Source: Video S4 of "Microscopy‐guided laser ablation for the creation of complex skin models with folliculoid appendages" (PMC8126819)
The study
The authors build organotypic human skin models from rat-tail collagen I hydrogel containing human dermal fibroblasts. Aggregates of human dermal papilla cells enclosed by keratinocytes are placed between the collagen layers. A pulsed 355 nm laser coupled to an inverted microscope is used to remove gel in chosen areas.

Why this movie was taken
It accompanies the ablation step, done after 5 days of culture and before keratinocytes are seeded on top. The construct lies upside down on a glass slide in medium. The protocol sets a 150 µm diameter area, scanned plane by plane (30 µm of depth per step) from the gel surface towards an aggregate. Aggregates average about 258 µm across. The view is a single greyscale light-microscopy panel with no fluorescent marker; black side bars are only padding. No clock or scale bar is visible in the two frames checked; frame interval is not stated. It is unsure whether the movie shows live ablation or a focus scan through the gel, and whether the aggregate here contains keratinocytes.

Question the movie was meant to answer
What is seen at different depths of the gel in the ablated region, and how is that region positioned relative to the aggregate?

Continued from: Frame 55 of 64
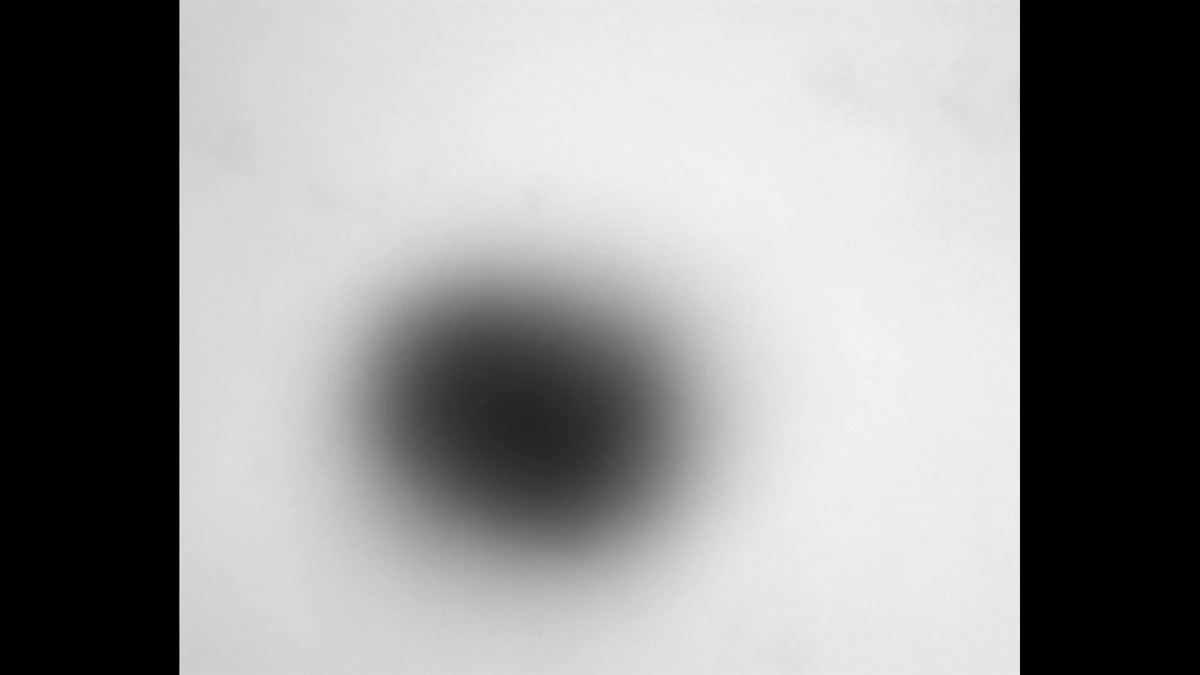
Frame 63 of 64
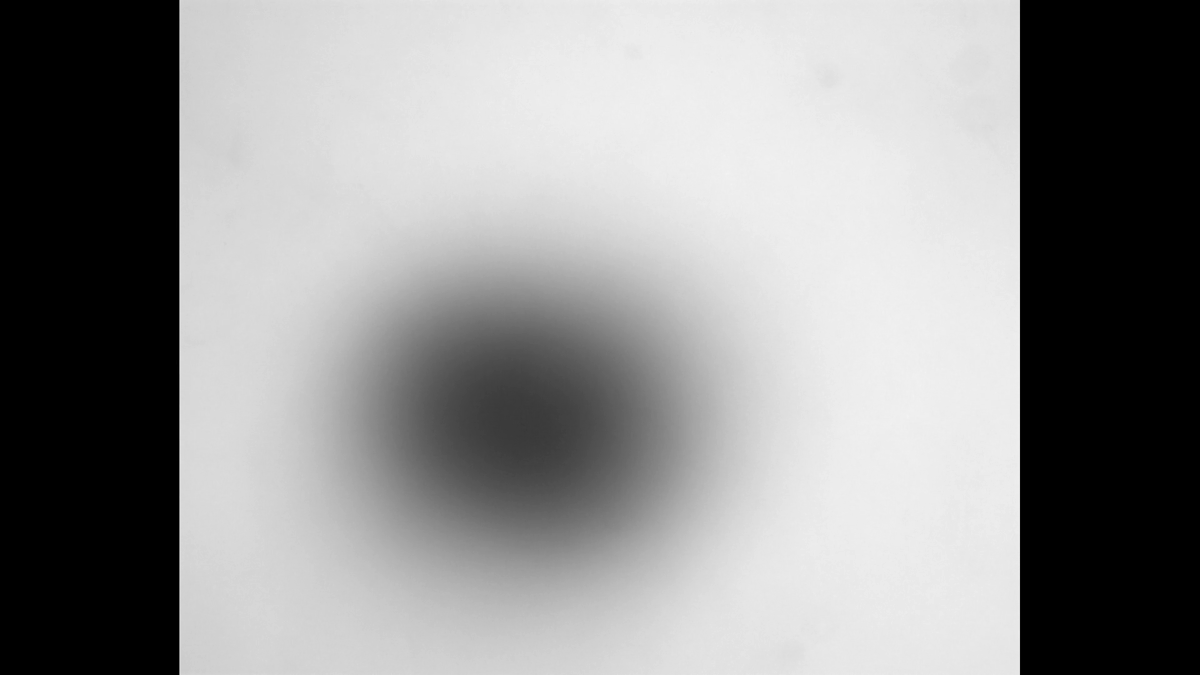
The focus takes its last steps into gel beyond the aggregate and then stops, with cells and matrix holding still. The aggregate's shadow lightens and spreads between frames 55 and 56 and slightly more by 58, then stays the same through 63. With the focus at rest, the aggregate shows no contraction, shedding or progressive loss of material, so this stretch gives no sign of live ablation, although blur would hide small changes.

A few compact specks emerge away from the aggregate as the earlier smudges fade, then keep their places. They could be rounded cells or debris. The faint rounded outline beside them is not a cell: it has stayed in the same spot at every focus since the first frame, as a mark on the optics would. No spindle-shaped fibroblast resolves, so spread cells are probably sparse at this depth, or the focus is nearing the construct's far face.

No cut rim appears, so the scan still supports a channel opening over the aggregate and ending before its far side. Whether it touches the aggregate's cells remains unproven.

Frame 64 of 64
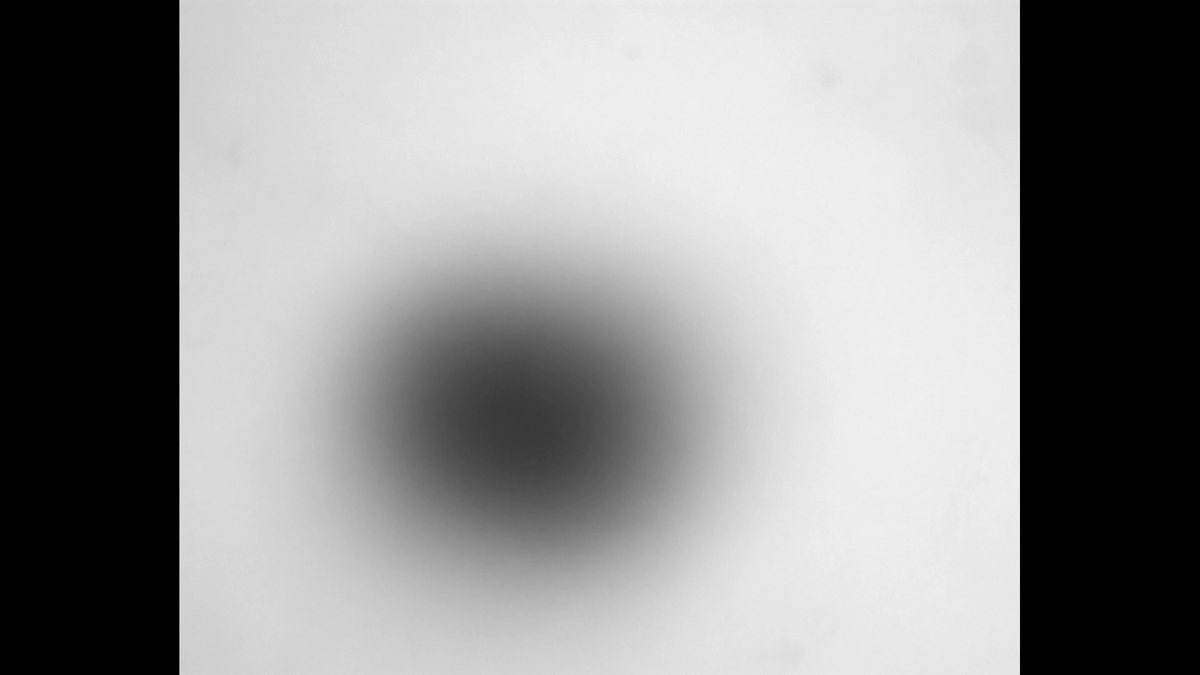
The aggregate and the gel beyond it show no visible change in this last step. The aggregate's shadow keeps its position, breadth and dark core, and the few specks beside it stay in place, differing only slightly in contrast. The cell mass is therefore not visibly contracting, breaking up or being cut, though blur would hide changes in single cells.

The core's persistent darkness fits an aggregate still thick enough to block most of the light. A wide hole through it would probably have let a brighter patch through, but a shallow cut into its near side would not show here.

Taken together, the scan shows a cleared opening in fibroblast-bearing collagen nearer one face, with the aggregate deeper and roughly beneath it. That would shorten the path for keratinocytes seeded later, but the movie shows neither their entry nor proven contact between channel and aggregate.

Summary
This skin model pairs fibroblast-bearing collagen with a buried follicle-like cell aggregate. The laser removes collagen to shorten the route between the aggregate and keratinocytes seeded later. The movie is best read as a stepped focus scan after ablation: objects across the whole field change together, and no removal is seen. In the study's Video S1, which appears to show live cutting, dark bubbles appear and shift while the gel stays in focus; nothing here behaves that way.

Streaks, probably spread fibroblasts and aligned collagen, sharpen from frame 9. A nearly circular opening without visible streaks is sharp by frame 12, and a compact dark body resolves beside its wall at 15. A small round outline (19–22) gives way to a wider disc (24) that merges into the aggregate's shadow by 30. The aggregate then resolves as an opaque, lopsided mass: one end is sharp at 44–45, the other around 46–49. By 52 the focus lies beyond it, where a kinked body, possibly a fibroblast, and a faint strand are visible until 54. From 58 to 64 little changes. No aggregate growth, contraction or break-up, or keratinocyte entry, is visible.

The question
Partly answered. The scan passes through cell-bearing gel (frame 9), the cleared opening (12–14), its deeper part with the dark body and round outline (15–22), gel with probable cells over the aggregate's margins (30–36), the aggregate (44–49) and gel beyond (52–64).

Comparing frames 13 and 45 puts the whole opening inside the aggregate's outline. It is about 0.6 of the aggregate's long axis wide and covers about half its area. Its centre is displaced from the aggregate's by about a quarter of the opening's width, toward the darker, firmer end. If the opening has the protocol's 150 µm diameter, the aggregate is roughly 240 by 185 µm, close to the study's average. The channel is therefore aimed at one end of the aggregate, but no clear floor is seen: the disc at 24 could be the aggregate's cap or its shadow. No cut appears beyond the aggregate. Whether the channel touches or cuts its near side stays unknown, because the aggregate is opaque and depth steps are uncalibrated. Two dark specks on or just above its near side (37–43), one within the opening's footprint and one at its rim, could be laser marks, debris or cells.

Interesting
First, the aggregate has shallow indentations and ends that focus at different depths (44–49). It may be two incompletely fused clumps, or unevenly compacted. Confidence in the shape is high, in the cause low. Differently labelled papilla cells and keratinocytes, imaged from aggregate formation onward, would test this.

Second, a grainy cluster touches the aggregate and rounded bodies lie nearby (44). Cells may be leaving the aggregate or never have joined it; debris is possible. In another collagen composite, papilla cells are reported to migrate out of spheroids into the matrix (PMC12729662). Confidence is moderate that they are cells, low on their origin. Keratin and papilla markers, a viability dye and imaging before and after ablation would separate these.

Third, streaks and spindle shapes are commoner on the cut side than beyond the aggregate (9–36 against 52–64). Fibroblasts may spread better, or be denser, near that face. Confidence is low because blur and shadow hide cells. Cleared gels stained for actin, nuclei and collagen would allow counting by depth, with and without an aggregate.

